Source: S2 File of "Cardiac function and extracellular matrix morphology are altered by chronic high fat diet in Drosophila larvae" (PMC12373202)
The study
The authors rear Drosophila larvae from hatching on standard food, food supplemented with 10-40% coconut oil (high fat diet), or 1 M sucrose food. They then examine body condition, the extracellular matrix around the heart, and the beating of the heart.

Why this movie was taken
It is an example heartbeat from one y1 w1118 (yw) female fed the 20% coconut oil diet; companion files show a control female and a 40% female. The live late third-instar larva was stuck to a slide dorsal side up and imaged by optical coherence tomography (OCT) at the widest point of the heart chamber. Single greyscale panel, a cross-section through the body; there is no fluorescent marker, and grey level is the OCT signal. The heart is not outlined or labelled in the frames. 400 frames at 20 frames per second, 20 s in total; no printed clock. Scale bars 250 µm, horizontal and vertical.

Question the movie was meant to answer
How do the size and shape of the heart lumen in cross-section change over successive beats in this larva?

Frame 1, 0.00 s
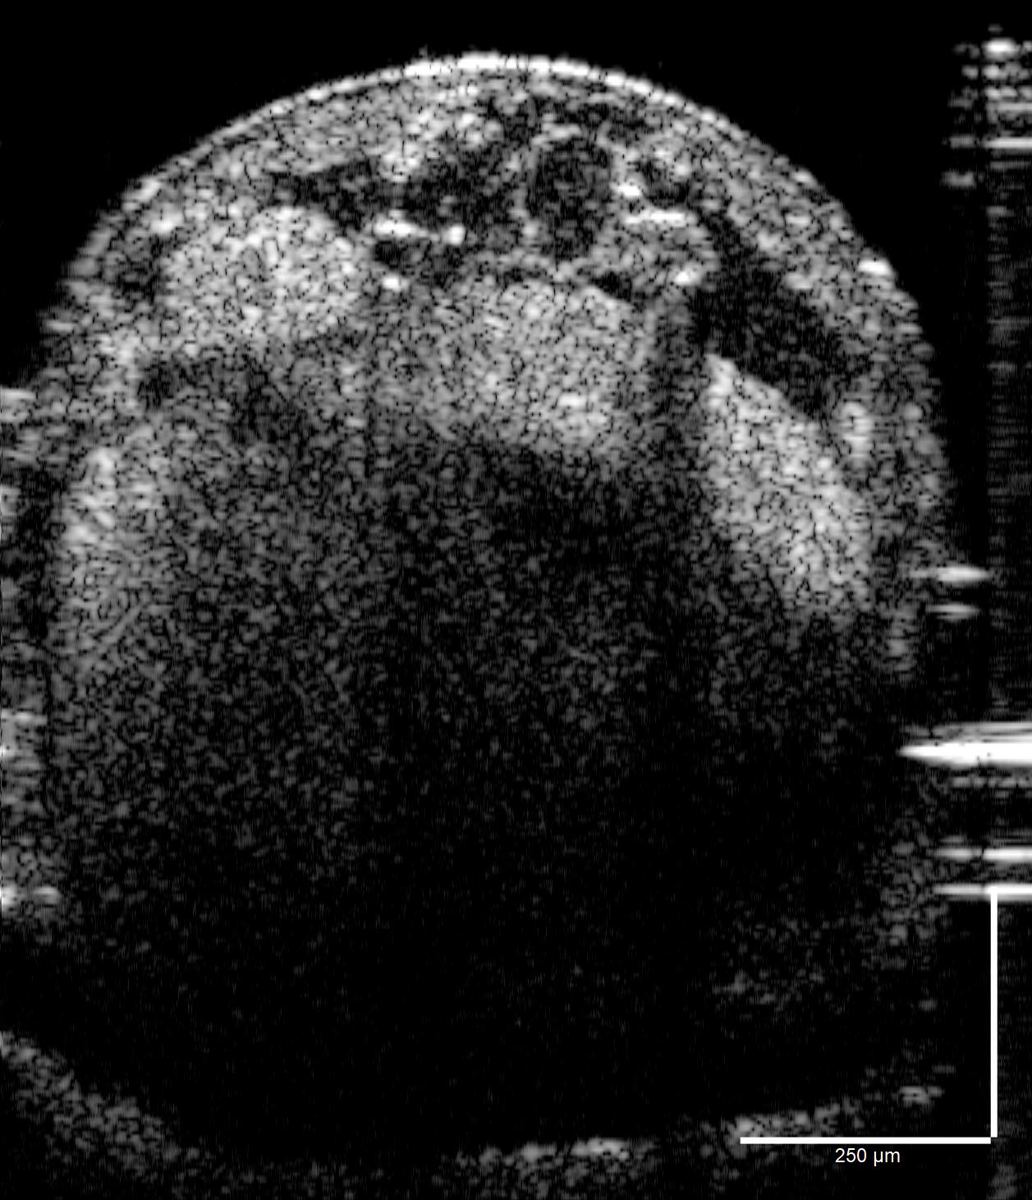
The larval heart is the wide posterior chamber of the dorsal vessel, a tube made of one layer of paired cardiomyocytes just under the dorsal body wall. Its beat is myogenic: circular myofibrils contract and narrow the lumen, sending hemolymph forward through the aorta, and the chamber then refills through valved ostia. Alary muscles and a collagen- and Pericardin-containing matrix suspend the tube and help pull it open in diastole. The experiment asks whether a lipid-rich diet alters this cycle, through the muscle, the matrix or the surrounding tissue; this female ate 20% coconut oil.

Contrast here comes from scattering, so hemolymph is dark while membranes, fat and air-filled tubes are bright. The best candidate for the lumen is the dark upright oval near the dorsal midline, roughly 80 by 120 µm, bounded by a thin scattering wall. Strong paired reflections on either side probably mark the dorsal tracheal trunks, and the coarse granular masses beneath and beside them are probably fat body, perhaps with gut. Other dark spaces nearby are likely open hemocoel, so only rhythmic narrowing will confirm the heart. The candidate lumen is open now, consistent with diastole, but one frame cannot fix its phase.

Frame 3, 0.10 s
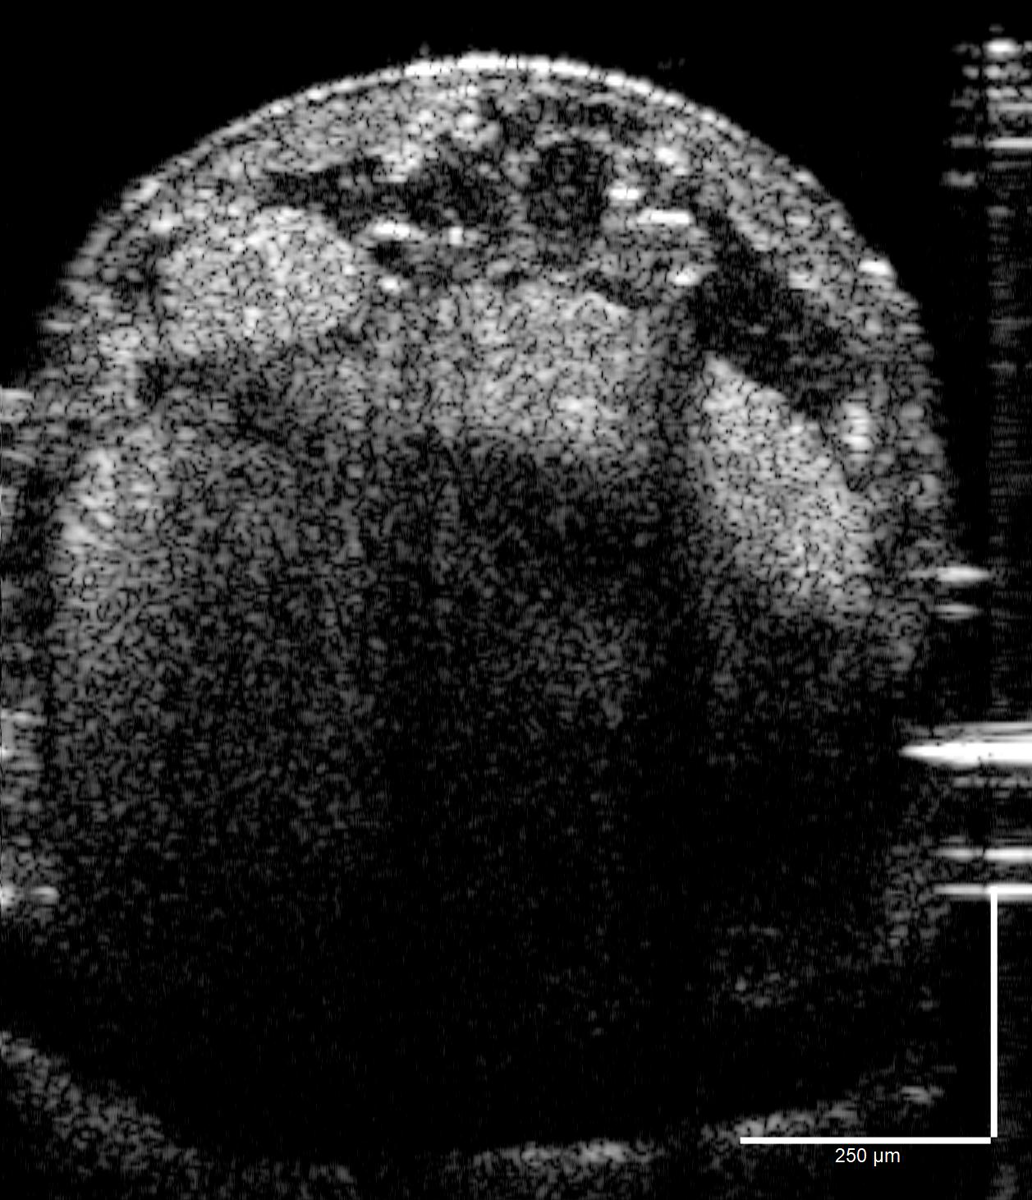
The candidate heart chamber is filling rather than sitting still: over these 0.10 s its ventral wall moves down by about 7 µm and the lumen grows from roughly 126 to 131 µm tall. The lower part of the wall facing the neighbouring dark space moves outward by a similar amount, while the dorsal wall hardly shifts. The step is small but progressive across all three samples, and larger than the frame-to-frame scatter of the wall, so it is more than speckle. If this is the heart, the cardiomyocytes are probably relaxing after a contraction that ended near or before the first frame, and the alary muscles and matrix are re-extending the tube.

In other work, larval hearts beat about 2.5 to 4.6 times per second [PMC3003684, PMC4565115], so a filling phase of 0.1 s or more fits a normal cycle. One expansion does not prove a beat. The adjoining dark space, probably hemocoel, has no closed wall that expands with it.

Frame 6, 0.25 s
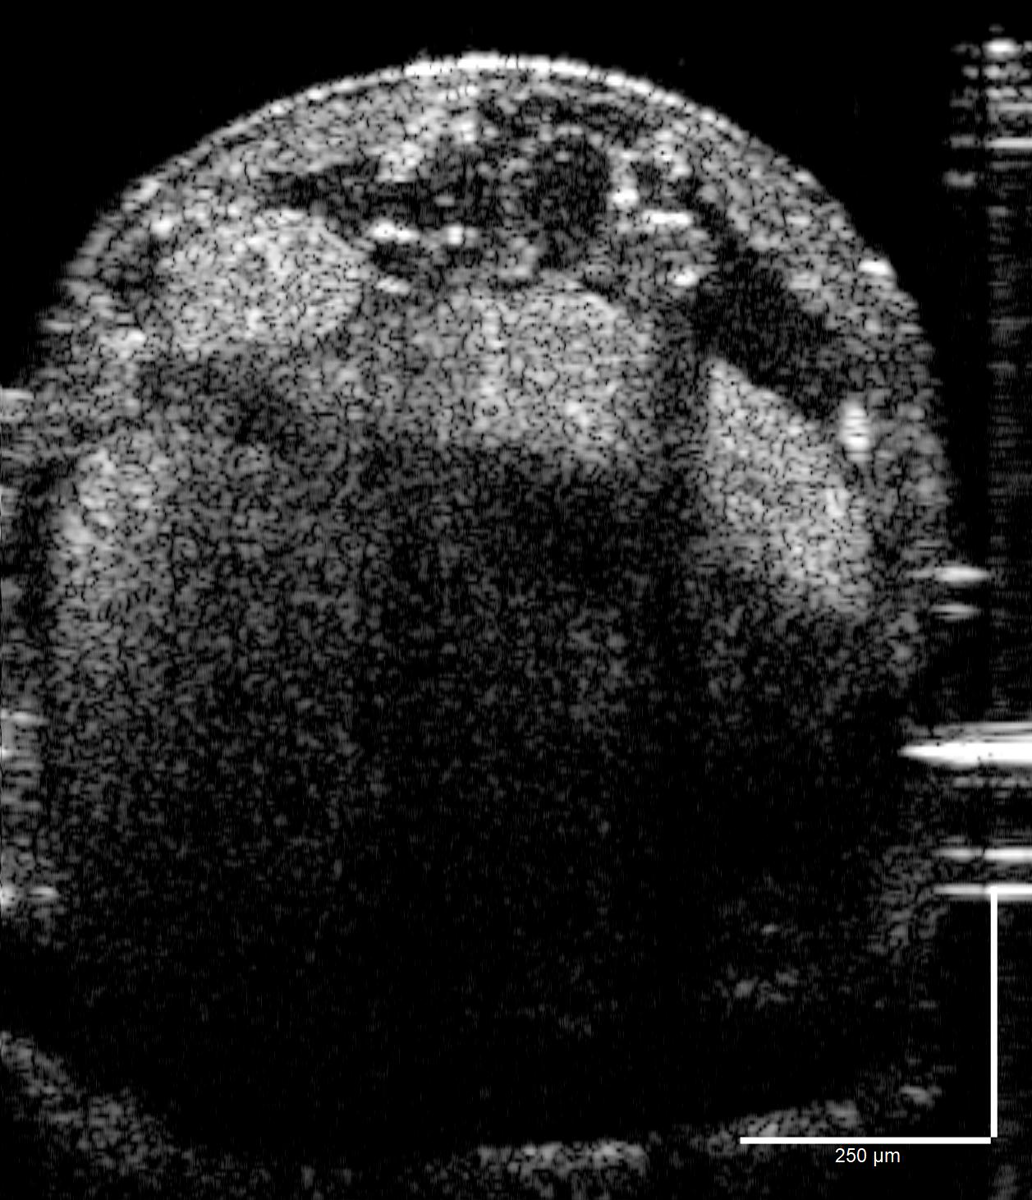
The candidate heart chamber completes its filling. The wall on the ventral side and toward the neighbouring dark space keeps moving outward from 0.10 to 0.25 s, then slows, and the lumen reaches about 135 µm tall and close to 100 µm wide. If this is the heart, the cardiomyocytes are now relaxed, and the tube is held near its full size by the alary muscles and matrix. The dorsal wall and the tracheal reflections stay almost in place, so the tube enlarges mainly ventrally and the body is not simply shifting.

The narrow cleft over the probable fat body appears a little smaller, which fits the chamber settling toward the tissue beneath it, although in so few samples this could also be speckle.

The expansion has taken about a quarter of a second. A chamber that fills this slowly is unlikely to beat faster than about 4 times per second here. A narrowing has yet to be seen, so its identity as the heart is still provisional.

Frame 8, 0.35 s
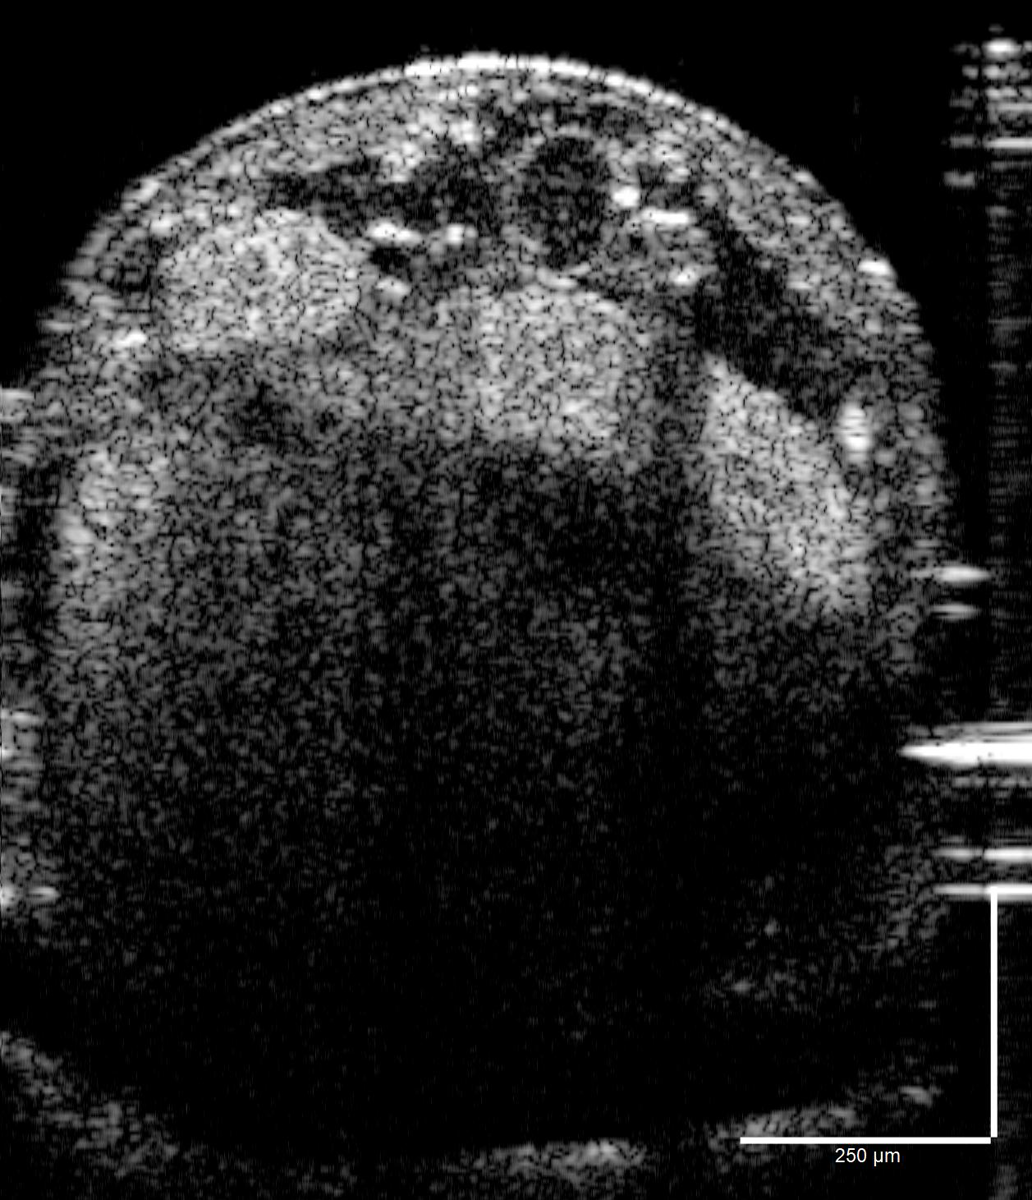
The candidate heart chamber passes its fullest state and just begins to narrow. It is largest at 0.25-0.30 s, roughly 95-100 by 135 µm, and by 0.35 s the lower wall facing the neighbouring dark space has moved inward by about 4 µm. That is little more than the scatter of the wall, but it is the first reversal after steady filling, and could be cardiomyocytes starting to shorten.

The wall now shows as a nearly complete ring: the side facing the neighbouring dark space, diffuse at 0.25 s, is distinct at 0.30 and 0.35 s, and a thin arc closes the bottom just above the probable fat body. A closed, thin-walled contour that expands and then turns back favours the heart tube over an irregular hemocoel gap. The faint grain inside is probably weak scatter from hemolymph or its cells.

The cleft above the probable fat body has nearly closed, as expected if the full chamber lies against that tissue.

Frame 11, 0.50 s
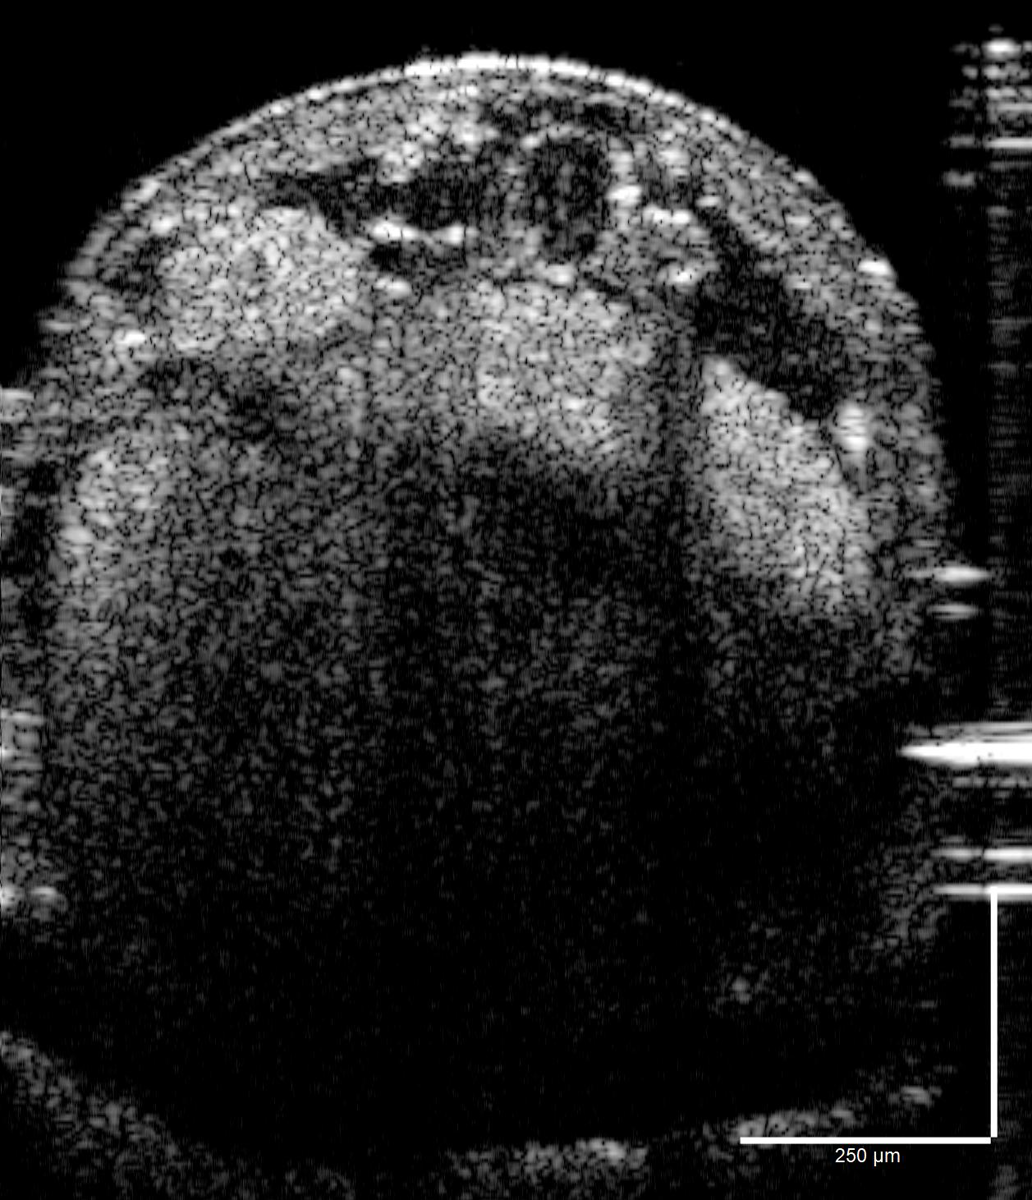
The candidate heart chamber makes a small contraction and starts to refill. Between 0.35 and 0.45 s its ventral wall rises by about 7 µm and the lumen shortens from roughly 133 to 125 µm, probably as circular myofibrils in the cardiomyocytes shorten. By 0.50 s it is already a little taller again. The stroke is shallow: the lumen stays wide open, and most of the movement is in the wall on the ventral side and toward the neighbouring dark space, with the dorsal wall almost fixed.

The chamber was last this small near 0.00 s, which suggests a cycle of about 0.45 s, or roughly 2 beats per second, although one cycle cannot set a rate. Diet cannot be inferred from one larva.

At 0.50 s scatter inside the lumen forms vertical streaks and that wall blurs, which would fit moving hemolymph or wall, but speckle can do the same. The cleft over the probable fat body is open again at 0.45 and 0.50 s, as expected when the shorter chamber lifts away.

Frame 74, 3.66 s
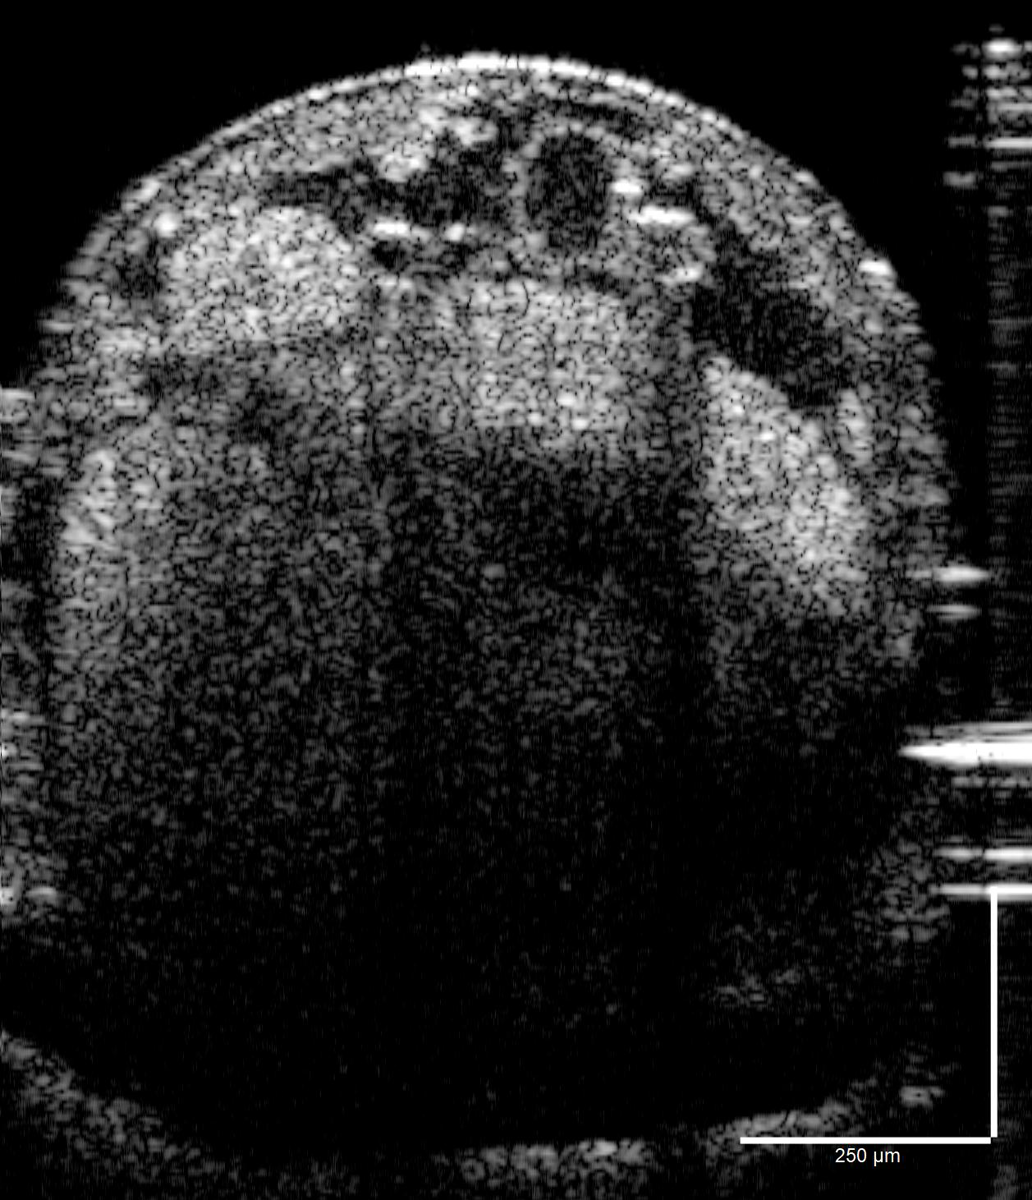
The chamber beats, which identifies it as the heart. From 0.5 to 2.3 s the wall on its ventral side and toward the neighbouring dark space moves in and out about every 0.45 s, by roughly 10 µm, and the dorsal wall moves much less. The lumen never nearly closes.

One contraction is far larger. At 1.65-2.0 s the ventral wall and its lateral side push in while the dorsal wall comes down several micrometres; the lumen shortens from about 130-135 to 111 µm and loses about a quarter of its area. Most of the area is back by 2.1 s, the lateral part more slowly. This could be a strong cardiomyocyte contraction with slow tonic shortening, or neighbouring tissue pressing on the tube.

The beat then fades. From about 2.5 to 3.4 s the chamber stays full, near 135 µm tall, and by 3.66 s it has slowly shortened to about 125 µm. Larval hearts are known to pause around body movements [PMC3003684], but no large body movement shows here, so the cause is open.

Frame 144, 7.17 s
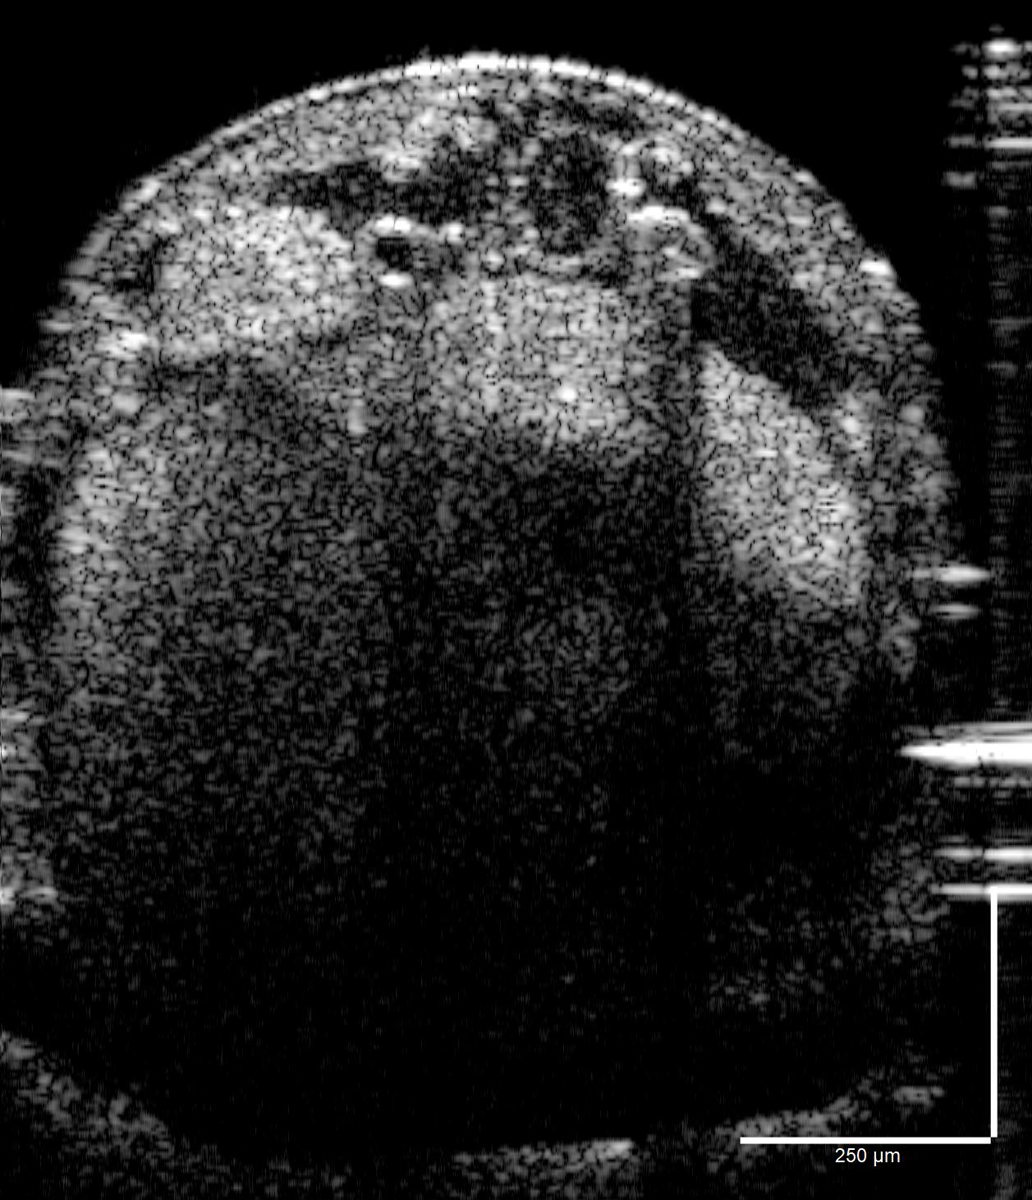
The heart goes through a long, partly contracted spell and then reopens quickly. From about 4.6 to 5.85 s the ventral wall and its lateral side stay pushed in, and the lumen is about 122 µm tall instead of 135, with its area down by roughly 14% on average. Small beats of the wall toward the neighbouring dark space continue on top of this, so the rhythm has resumed while the resting size is reduced. The spell ends between 5.8 and 6.2 s, when the lumen regains its full area and the dorsal wall lifts by about 10 µm. A slow rise in cardiomyocyte tone followed by elastic recoil of the matrix would explain this; tissue pressing from the lateral side is an alternative.

Clear beats follow. The lumen is about 124 µm tall at 6.67 s, 136 µm at 6.87 s and 122 µm by 7.17 s, one cycle in half a second, mostly from its ventral wall rising. At 7.17 s, near its smallest, the wall toward the adjoining dark space blurs, which fits wall or hemolymph motion. The beat stays shallow, and one larva does not reveal a diet effect.

